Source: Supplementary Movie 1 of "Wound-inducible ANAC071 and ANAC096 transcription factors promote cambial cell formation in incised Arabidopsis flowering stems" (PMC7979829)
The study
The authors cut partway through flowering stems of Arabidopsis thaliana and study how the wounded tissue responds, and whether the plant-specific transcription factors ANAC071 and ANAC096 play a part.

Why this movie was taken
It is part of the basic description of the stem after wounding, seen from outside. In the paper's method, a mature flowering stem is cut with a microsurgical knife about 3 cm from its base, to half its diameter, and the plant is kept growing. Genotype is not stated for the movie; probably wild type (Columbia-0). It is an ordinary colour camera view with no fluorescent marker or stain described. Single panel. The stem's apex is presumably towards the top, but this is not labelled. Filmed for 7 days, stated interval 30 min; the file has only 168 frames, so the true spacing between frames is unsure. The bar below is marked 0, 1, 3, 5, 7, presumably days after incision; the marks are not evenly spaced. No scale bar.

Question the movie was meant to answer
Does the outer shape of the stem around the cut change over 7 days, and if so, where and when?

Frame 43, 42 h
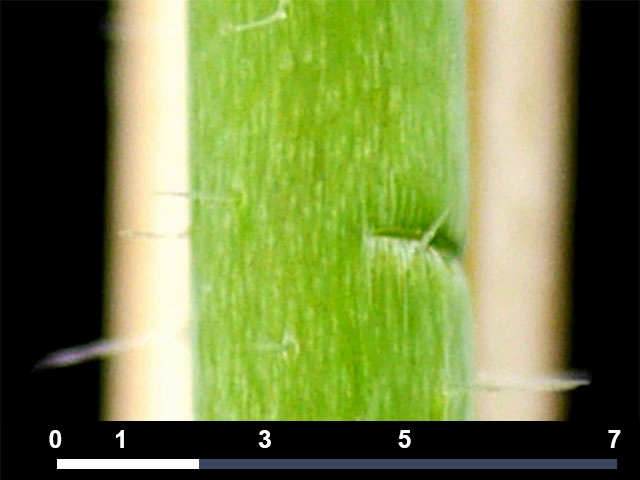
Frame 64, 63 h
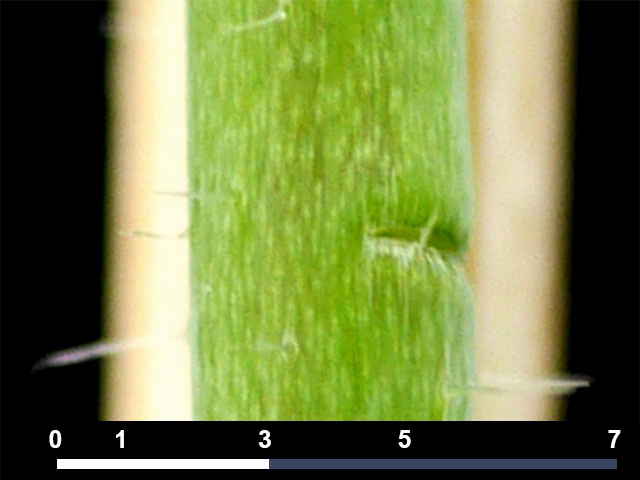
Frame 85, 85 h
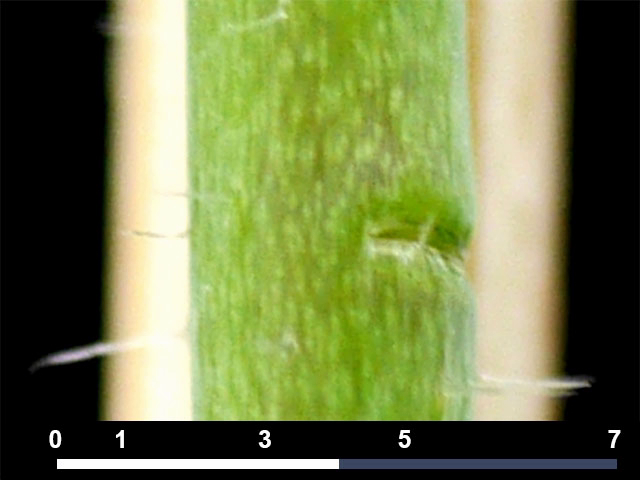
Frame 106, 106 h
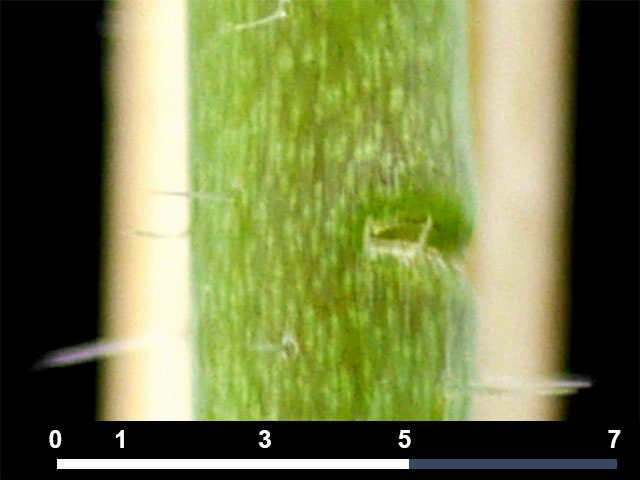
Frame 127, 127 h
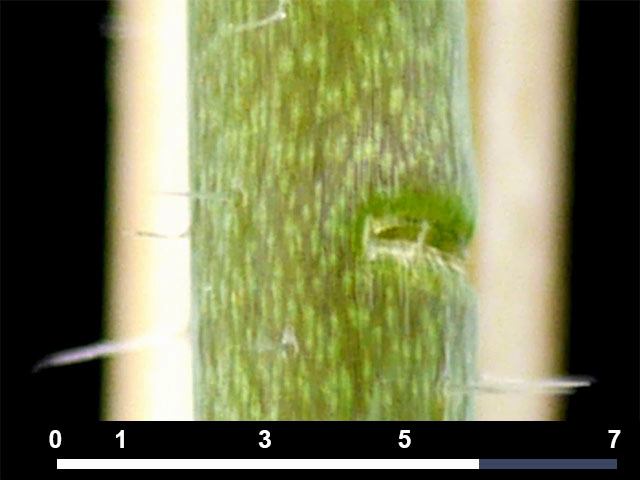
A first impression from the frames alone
The green upper-lip band appears before the pigment response and at about the time swelling begins, so it may mark the cells that respond to the wound. Seen: by about frames 29-43 the tissue just above the slit turns a smoother, deeper green. Its pale lengthwise streaks fade, and by about frames 77-86 it is a nearly uniform band. The start falls close to the first outward movement of the wounded flank, before the surrounding tissue dulls strongly. The band is therefore more than tissue left over when its neighbours turned purple-brown. Established: pale streaking of a stem surface comes largely from wax and from air spaces that scatter light. Inference: cortical cells here may enlarge and close their air spaces, or re-enter a juvenile or dividing state that keeps chlorophyll and suppresses anthocyanin. A steeper lip slope or thinned wax could produce the early part.

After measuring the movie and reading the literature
Wound's upper lip greens as swelling starts
In one filmed Arabidopsis stem, a thin strip just above the cut turned a deeper, less hazy green from about one day after cutting, near the time it began to bulge and the tissue above began to redden; what causes the change was not tested.

Three tests the biological claim needs could not be run: there is no second stem, no uncut or mutant movie, and no section of this stem. What follows is one stem, and the cause is inferred.

The skin just above the cut does become a darker, purer green from about day 1. Following the moving tissue, 13 of 18 lip patches lose more than 10% of green-channel brightness by frames 35-50, against 0 of 16 patches above and 0 of 27 controls. Red relative to green falls in 16 of 18, against 0 of 16 and 1 of 27. The patches overlap, so these counts show extent, not replication. Focus, drift and colour balance do not explain it. It is therefore more than tissue left green when neighbours browned.

Other parts of the observation weaken. Streaks do not generally fade at frames 29-43; contrast falls only by frames 71-80, with one of three tracked patches fading early. The band does not securely precede the pigment response: lip dimming comes 3-13 frames before reddening above, depending on threshold, and the lip's own R/G fall is not consistently earlier. It clearly precedes only the strong dimming of neighbours at frames 65-80. Swelling onset lies between frames 24 and 43 according to method, and the flank also moves outward away from the lip.

The best reading is that the lip loses whitish surface haze as the cortex starts to bulge. Fitted haze loss is positive in 16 of 18 lip patches, 0 of 16 above and 1 of 27 controls. But my first, shading-led version failed its control: shading is about the same everywhere, and the model's blue prediction works no more than moderately (10 of 18 lip, 10 of 27 control). Wax, gloss, air space and chlorophyll cannot be told apart in colour video.

The source paper gives expansion above the cut from days 2 to 5 and cortex expansion at day 3, so the band lies over tissue likely to be enlarging. It gives no support for a dividing or juvenile cortex: division is placed in inner tissues. Bulging cortex lips also appear in the double and triple mutants, so the band need not depend on ANAC071 and ANAC096.

Later the lip reddens less than the tissue above (median R/G 0.66 against 0.86). A pigment-poor wound margin is known in leaf explants, through ethylene signalling. What is left as new is a modest stem example and its time course.

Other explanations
(a) Tilt or shading alone: predicts no fall in R/G; R/G falls in 16 of 18 lip patches, and fitted shading is not special to the lip. 10% as sole cause.
(b) Water-soaking or closed air spaces without swelling: also gives haze loss and darker green. Nothing in the movie or the opened figures excludes it. 20%.
(c) Juvenile or dividing state keeping more chlorophyll: more chlorophyll could also lower R/G, so colour alone does not exclude it. Against: the paper places division in pith/protoxylem parenchyma, cambium and endodermis, and expansion in cortex. EdU images are uninformative for outer cortex, bright on the uncut side too. 7%.
(d) Only tissue left green as neighbours browned: refuted for the early phase, as the lip itself changes (13 of 18 patches darken), but it describes most of the late contrast.
(e) Camera artefact: less than 3%; 0 of 43 non-lip tracked patches show both changes.
(f) Dark slit tissue moving up into a fixed box: contributes to fixed-box values, since lip tissue moves about 5-14 px up, but tracked patches still darken. Vertical tracking is weak on lengthwise streaks. 10% as main cause.

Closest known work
PMC7979829 (source, opened): same tissue and days; reports swelling and cortex expansion from 2-3 DAI. Not there: the colour change and its day-1 onset.
PMC10214724 (opened at passages; nearest for the late phase): Arabidopsis leaf explants accumulate anthocyanin from day 1, but none is seen near the wound until day 7, and ethylene signalling blocks it there. Same: pigment-poor wound margin on similar days. Differs: detached leaf; no early darkening or swelling; pigment measured there, only inferred here; and in this stem the lip does redden, only less.
PMC5030676 (opened at passages): wounded inflorescence stems with auxin response around the wound, including cortex and epidermis at days 3-4. Differs: weight-loaded, decapitated stems; no surface colour in passages read.
PMC11945391 (opening seen in search only): green islands on senescent maple leaves, mostly linked to fungi.
LEFT AS NEW: in one stem, the time course of the lip's early haze loss and its weaker late reddening.

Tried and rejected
Shading as the main cause, supported at first by blue prediction in three patches, was withdrawn after the wider test: 10 of 18 lip and 10 of 27 control patches fit within 0.01. Hinge fits to lip/above brightness gave unusable onsets (intervals up to 6-73). Edge thresholds (39-43 at the lip) disagree with hinge fits (29-31), so the swelling onset is only known to about 15 frames; edge traces away from the lip are noisy. Onset order against neighbour reddening changes size with threshold. Bar calibration in a check was rough; day marks are read from the supplied sheets. Ten searches found no paper describing a green lip on a cut stem; searching titles and abstracts cannot exclude one.

